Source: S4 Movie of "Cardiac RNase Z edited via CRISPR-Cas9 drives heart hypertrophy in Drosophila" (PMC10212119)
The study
RNase Z is an enzyme that trims the 3' end of nuclear and mitochondrial pre-tRNAs; variants of its human counterpart, ELAC2, are linked to cardiomyopathy. The authors use CRISPR-Cas9 to remove the fly's own RNase Z only in heart muscle cells, supply a Cas9-resistant transgene (wild-type or variant), and examine heart structure and function.

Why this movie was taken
It is an example recording of one variant genotype, tinC-Cas9>gZ F155L, in a living 7-day-old adult Drosophila; separate movies show the wild-type-transgene control and another variant, T494I. The fly is glued to a slide, dorsal side exposed. Label-free optical coherence microscopy (grey level = backscattered light, no fluorescent marker) repeatedly scans the same transverse plane around abdominal segment A1. Single panel. The paper gives acquisition at about 126 frames per second; whether the file keeps every frame or real-time speed is not stated. A scale bar is drawn, but its length is not given.

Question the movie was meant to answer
How does the heart of this fly beat, and what are the size and shape of its lumen in cross-section at fullest expansion and fullest contraction?

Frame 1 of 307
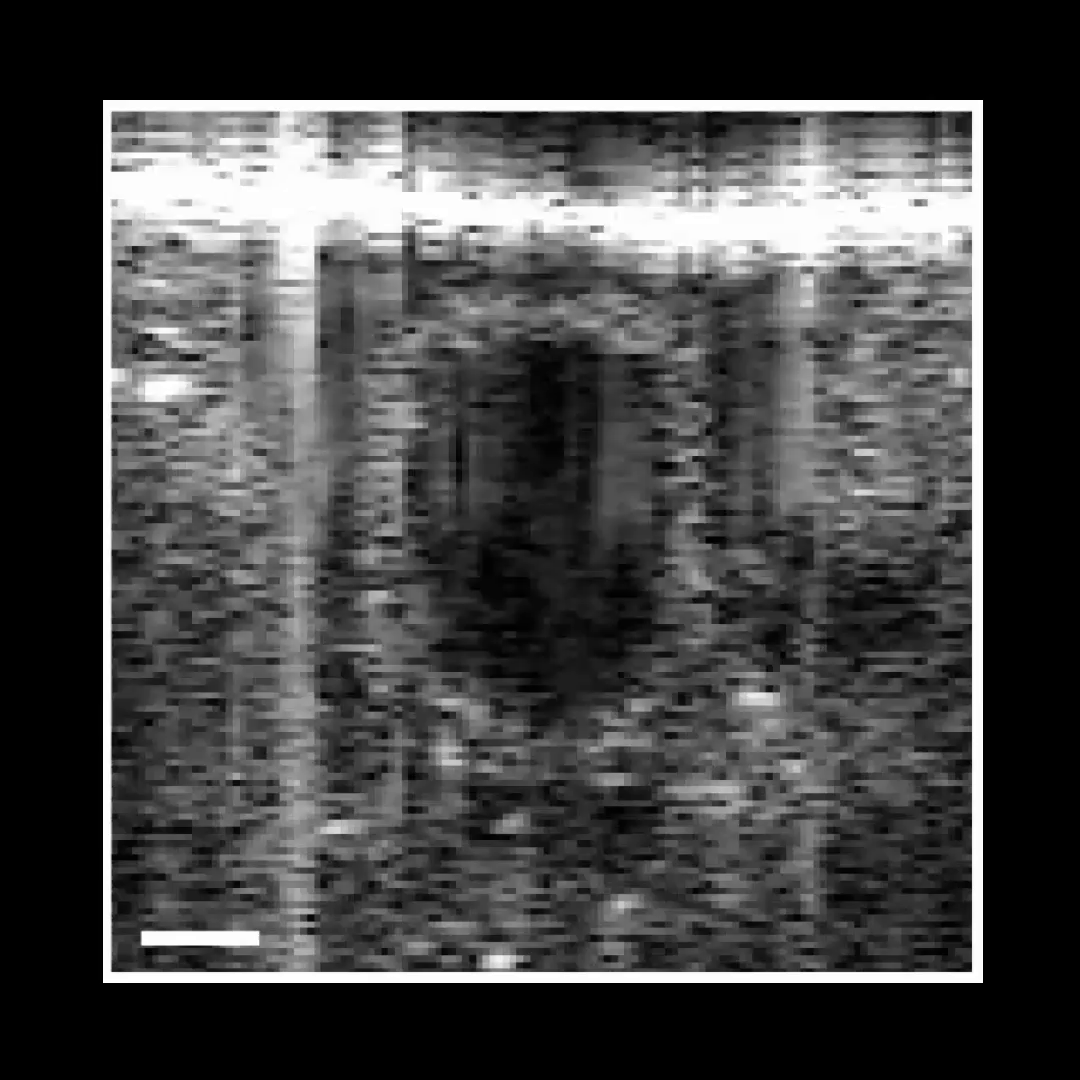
The fly's heart is a muscular tube just beneath the dorsal abdominal cuticle, and here a single transverse plane near A1, its wide anterior chamber, is scanned repeatedly. Paired cardiomyocytes form a thin wall around a lumen filled with hemolymph. In fly hearts generally, their circumferential myofibrils shorten to expel hemolymph toward the head, although the adult heart periodically reverses its direction (PMC5362267); on relaxation the wall recoils, probably helped by its matrix and suspending muscles, and refills through the ostia. That work depends heavily on ATP from mitochondria, whose translation needs tRNAs trimmed by RNase Z. In this fly the heart muscle relies on the F155L enzyme in place of its own, so the movie probes whether such cells can still contract fully, relax fully and keep a normal chamber size.

Hemolymph scatters little light, and it fills a continuous dark lumen, clearly deeper dorsoventrally than wide and narrowing at its ventral end. An open lumen does not mean a relaxed heart, because hemolymph can remain at peak contraction, so one frame cannot place this moment in the beat. The more scattering tissue around it includes the heart wall, but the wall is not resolved sharply enough from its neighbours to judge thickness. Whether the chamber is dilated needs the beat itself and the wild-type-transgene control.

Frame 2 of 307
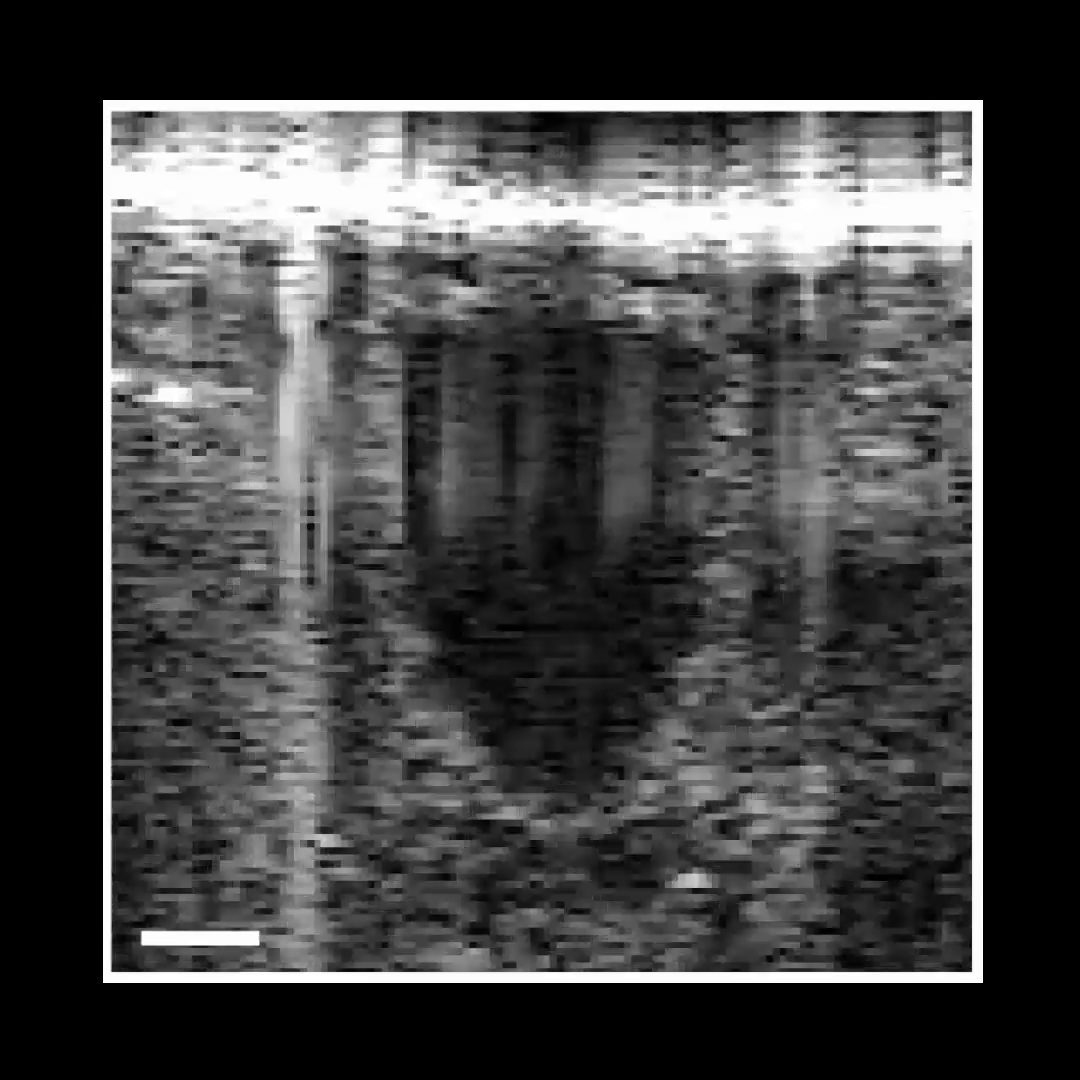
The heart is filling: its cardiomyocytes are relaxing and the tube is widening, so frame 1 caught a much more contracted chamber than this one. In one step the lumen gains over a quarter in depth and nearly a third in width. Its ventral tip has dropped by roughly a fifth of the earlier depth, the side walls have spread outward, and the dorsal edge has risen by about half as far as the tip fell.

That unevenness fits the anatomy: the dorsal side lies close under the cuticle, leaving the ventral wall freer to move. Probably calcium is being pumped back into the sarcoplasmic reticulum, cross-bridges are letting go, and matrix recoil and the alary muscles' pull are drawing hemolymph in through the ostia, though none of these is visible here. The ventral wall now forms a clearer, tapered boundary.

F155L heart muscle can therefore still relax substantially. Whether this is fullest expansion remains open, and with uncertain frame spacing its speed cannot be judged.

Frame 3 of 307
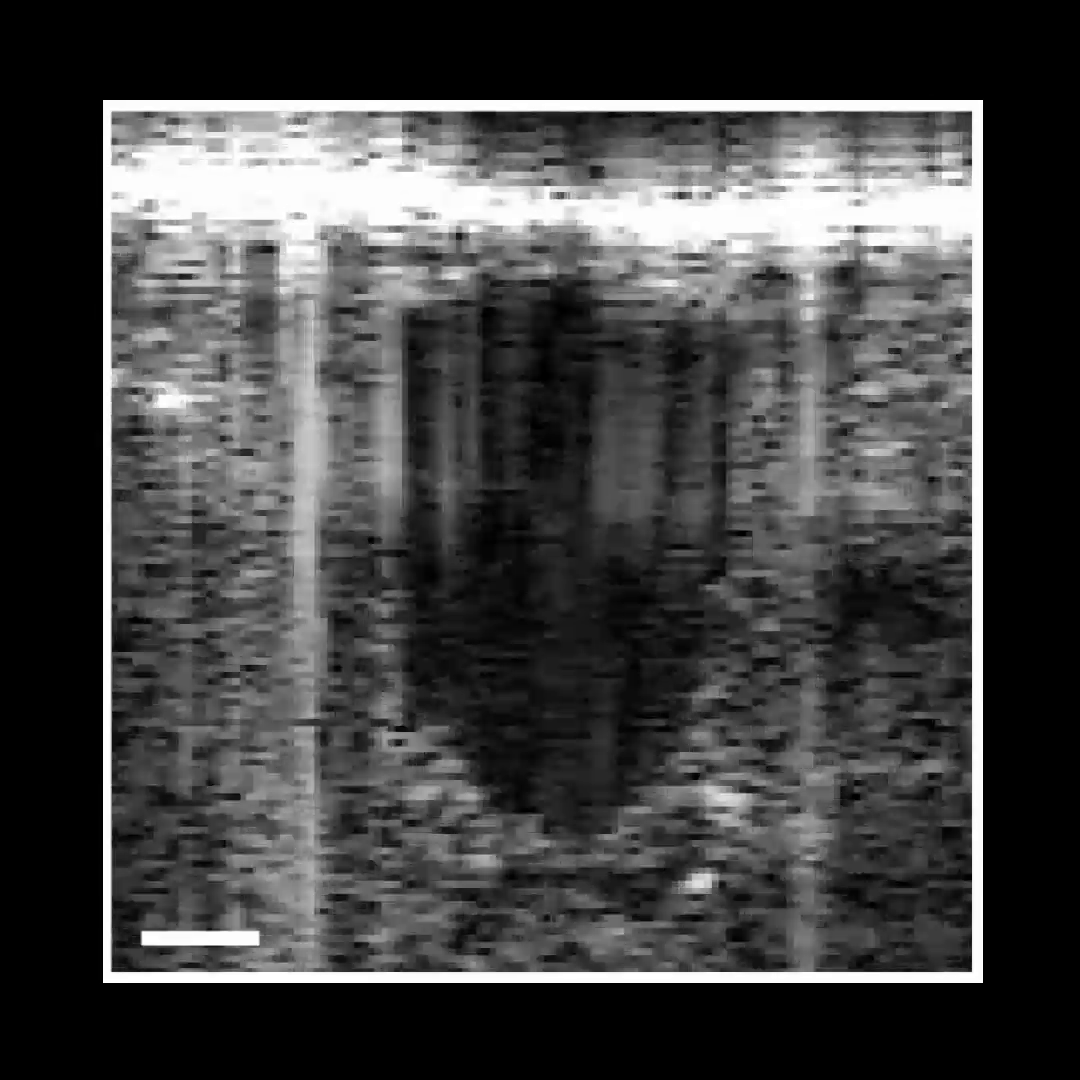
The heart is still filling, but it now gains more in width than in depth. The ventral tip has descended only a little further, by less than a tenth of the lumen's depth, whereas the lower flanks have moved well apart. The chamber is about a third wider at that level, changing from a sharp V toward a broad shield that still tapers ventrally. A bright scatterer in the tissue below has barely moved, so the wall itself is expanding rather than the whole fly shifting.

If frames are evenly spaced, the smaller ventral step suggests that lengthening along this axis is nearing its limit. Probably the cardiomyocytes have lost most active tension, and recoil of the matrix and suspending muscles, plus incoming hemolymph, is rounding out the flanks.

F155L muscle thus yields in both directions, giving no sign yet of a wall held stiffly contracted. The next frames must show whether this is fullest expansion.

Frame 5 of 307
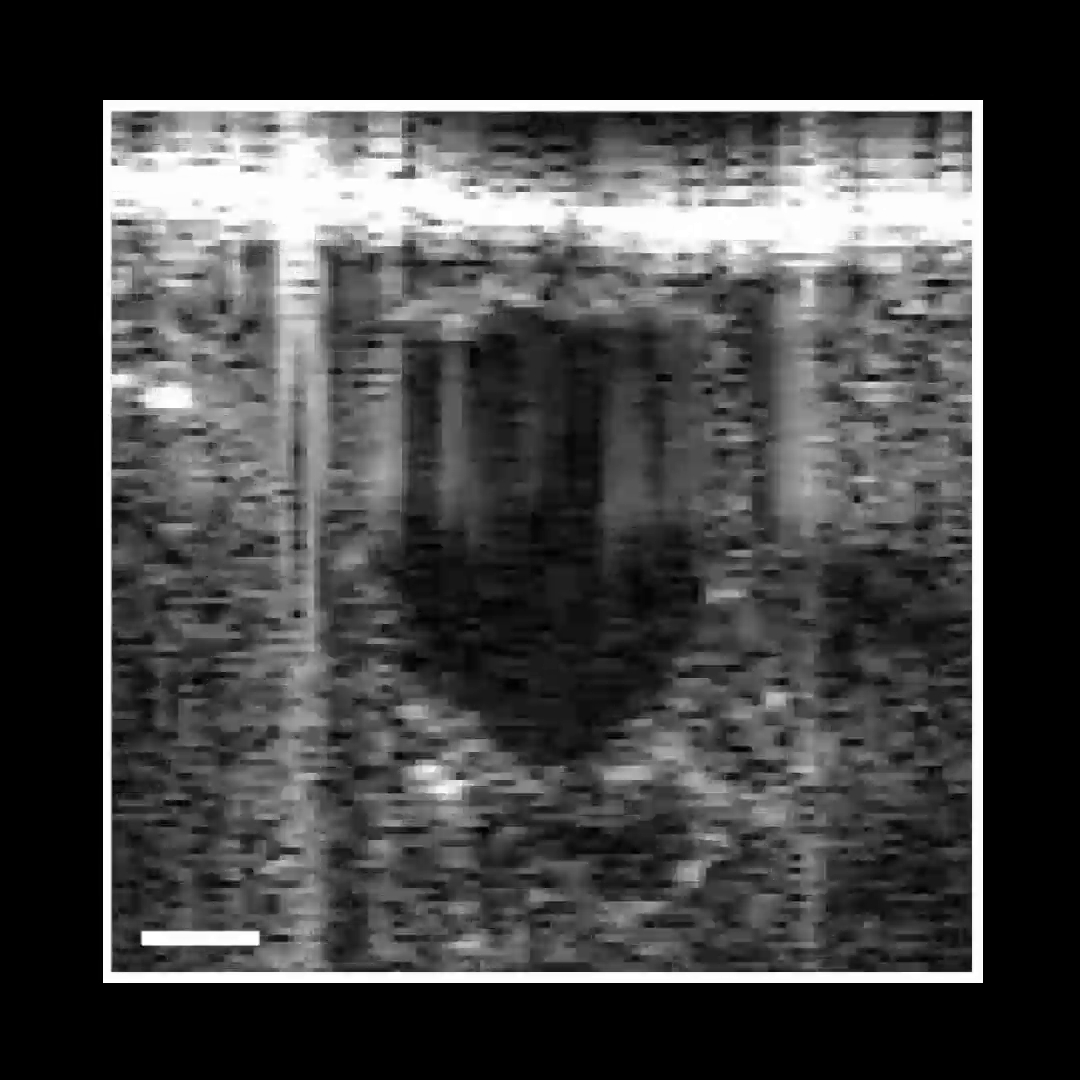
The heart has passed its peak of filling and begun to contract. The chamber held near its largest size briefly, with the dorsal edge slightly higher and the flanks slightly fuller, so this is the widest expansion so far. The lumen then lost nearly a fifth of its depth within a single frame step. Its width fell much less, so emptying has begun mainly along the dorsoventral axis, with the dorsal and ventral walls moving inward by similar amounts. The scatterer below the heart stayed almost still, which again points to wall movement rather than a whole-fly shift.

Probably an action potential spread through the coupled cardiomyocytes, calcium entered the cytosol and circumferential myofibrils shortened, pushing hemolymph along the tube; one plane cannot show in which direction.

F155L muscle can therefore switch from filling to shortening. A whole adult beat lasts about 0.15 s in one-day-old control flies (391 beats per minute, PMC4565115), so losing this much depth in one step, 8 ms at the acquisition rate, suggests that this file skips frames. A large lumen remains, so this is not necessarily fullest contraction.

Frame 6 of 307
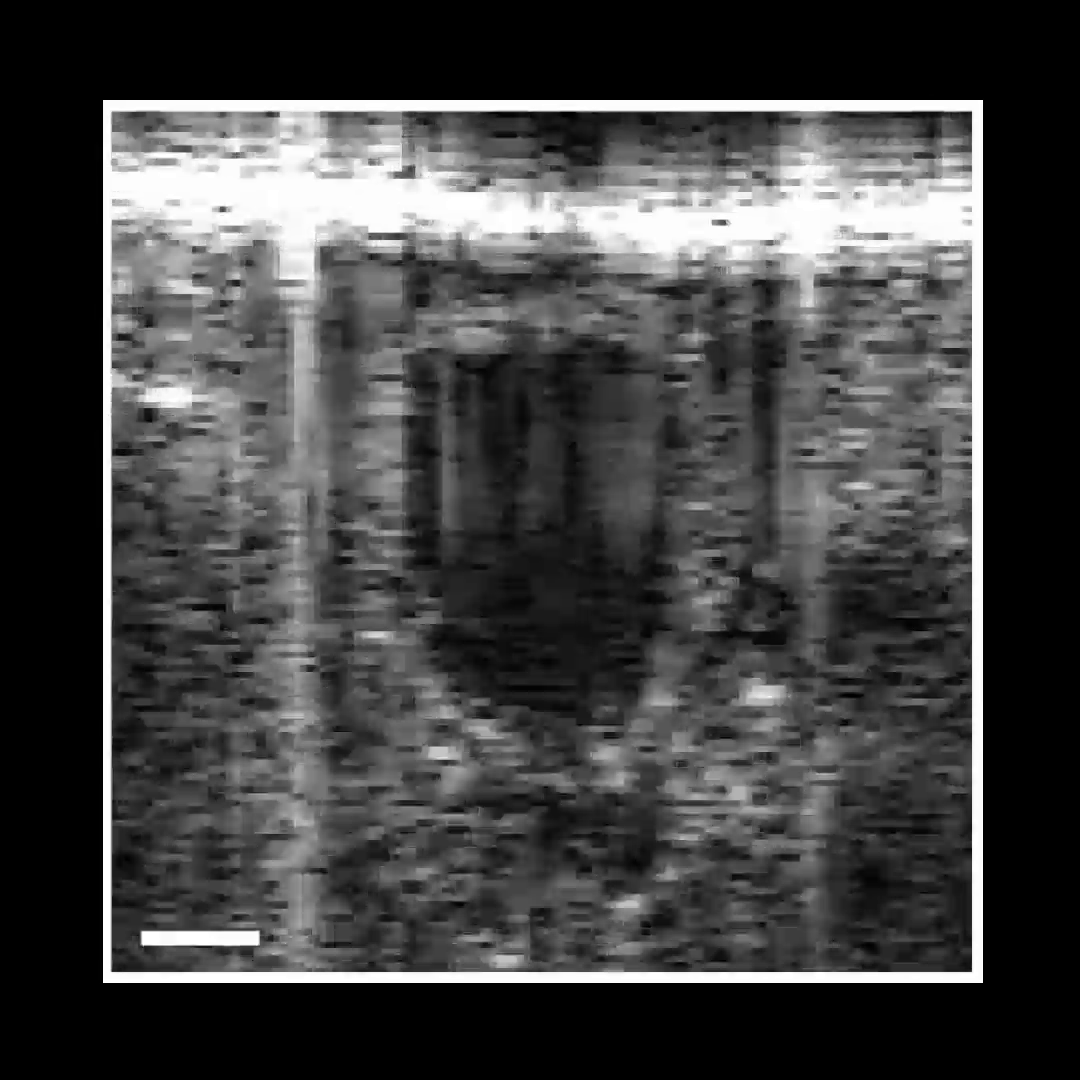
The heart is still contracting, and its cardiomyocytes now draw the side walls in as well as shorten the chamber. The lumen loses roughly a quarter of its width but only about a tenth of its depth, so its cross-section falls by about 30% and its tip becomes blunter. Narrowing has caught up with the earlier, mainly dorsoventral emptying. The dorsal and ventral edges approach each other by similar amounts, while a bright scatterer in the lateral tissue stays put, so the tube is closing in on itself rather than the fly shifting.

Scattering bands now hug the lower flanks, and the tissue beneath the tip looks deeper. This may be the wall thickening as circumferential myofibrils shorten at nearly constant cell volume, though speckle hides its outer edge. Probably calcium-activated cross-bridges are still cycling, driving hemolymph out of this plane.

F155L muscle therefore sustains shortening around the tube. The lumen remains open, and fullest contraction is not yet established.

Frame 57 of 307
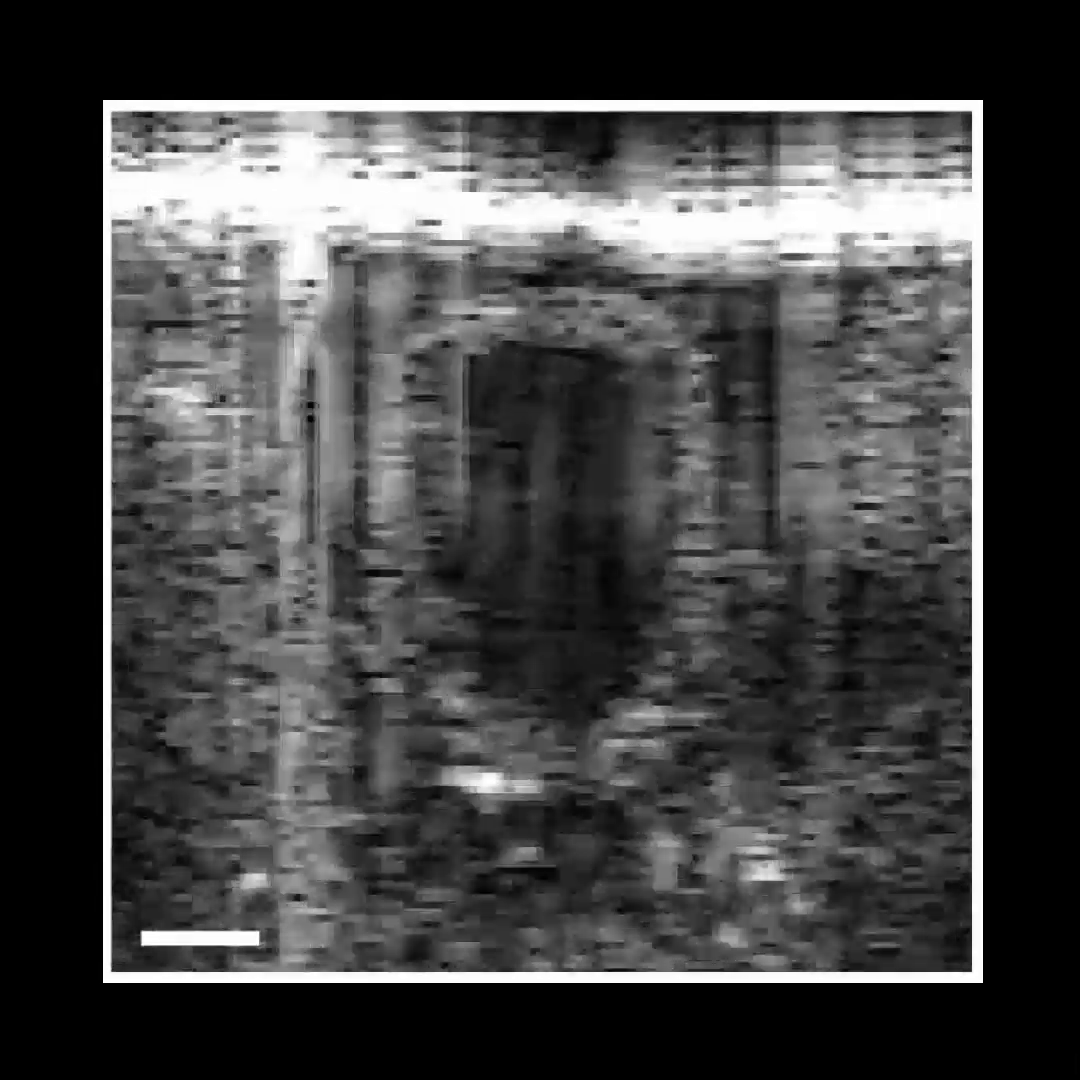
The heart keeps up its rhythm after roughly ten beats, with no obvious dilation or loss of wall movement. The current frame catches a more complete contraction than frame 6: the lumen has nearly the same depth but is about a tenth narrower. In the latest beat the chamber loses about 30% of its depth and nearly two-fifths of its width from its fullest, so its cross-section falls by more than half. The lumen stays open, and hemolymph left in this plane at peak shortening is probably residual volume.

At contraction a distinct scattering band arches over the lumen and hugs its ventral flanks, whereas at fullest filling it is less distinct. This strengthens frame 6's suggestion that the cardiomyocyte wall thickens as myofibrils shorten.

One beat takes about five or six frames. At 126 frames per second that would be about 23 Hz, more than three times the roughly 6.5 Hz reported for one-day-old control adults (PMC4565115), so the file almost certainly skips frames.

F155L muscle thus sustains repeated beating over this interval; only the wild-type-transgene control can show whether its size or shortening is normal.

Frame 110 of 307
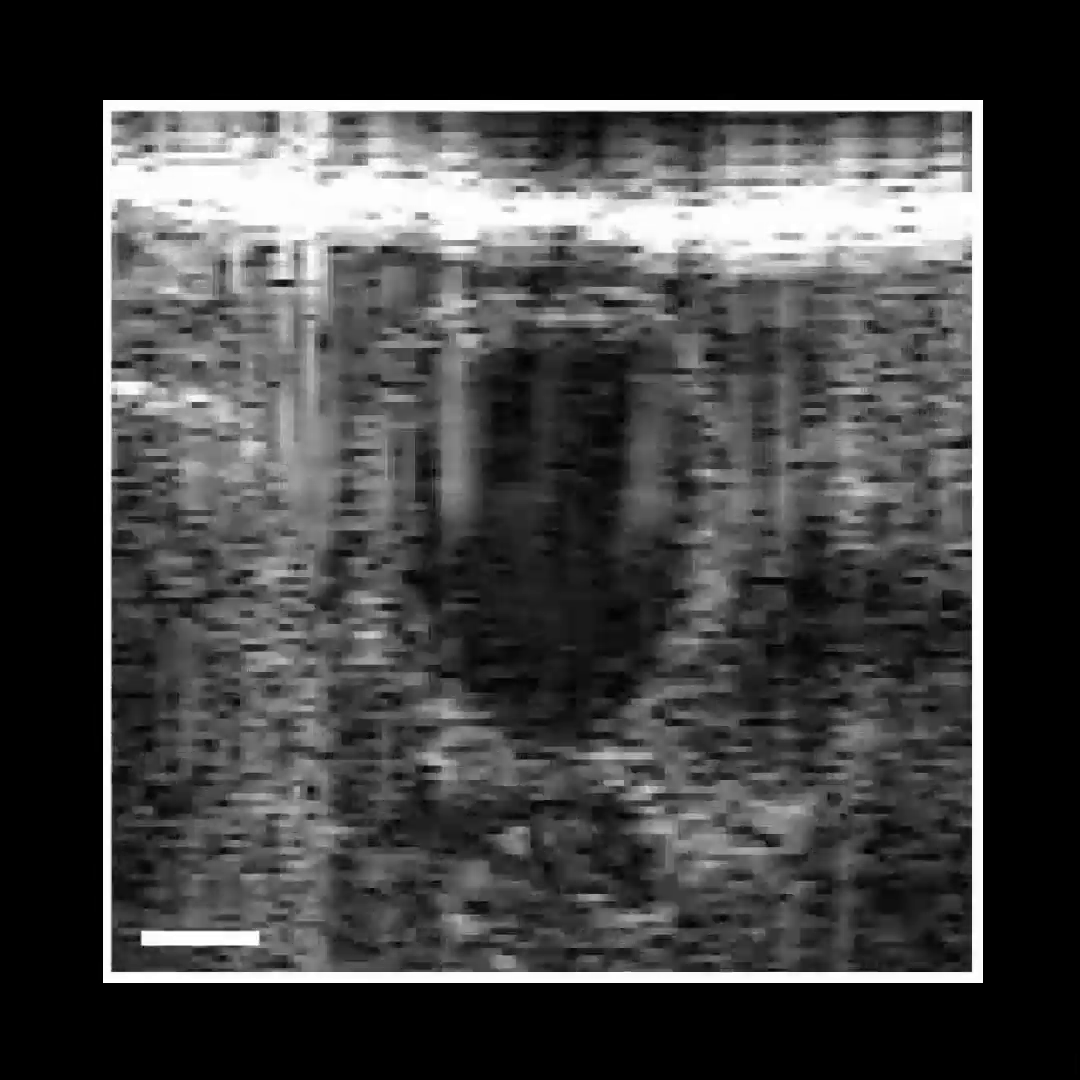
The heart is still beating in the same pattern after roughly ten more beats, at five to six frames each, so pacing and contraction in this F155L heart look steady. The current frame is well into contraction: the lumen is nearly as shallow as in frame 57 but its flanks are wider. The smallest lumen of this beat closely matches frame 57, so residual volume has not built up. From fullest filling to smallest, depth falls by about a third and width by roughly two-fifths, which cuts the cross-section by nearly 60%.

Emptying again begins dorsoventrally, with narrowing following a step later. At similar depths, the chamber is therefore clearly wider while emptying than while refilling, here by about a quarter. Perhaps lateral tethers, or hemolymph arriving from behind, hold the flanks out briefly while circumferential tension builds. Relaxation reopens depth and width more together, mostly within two steps.

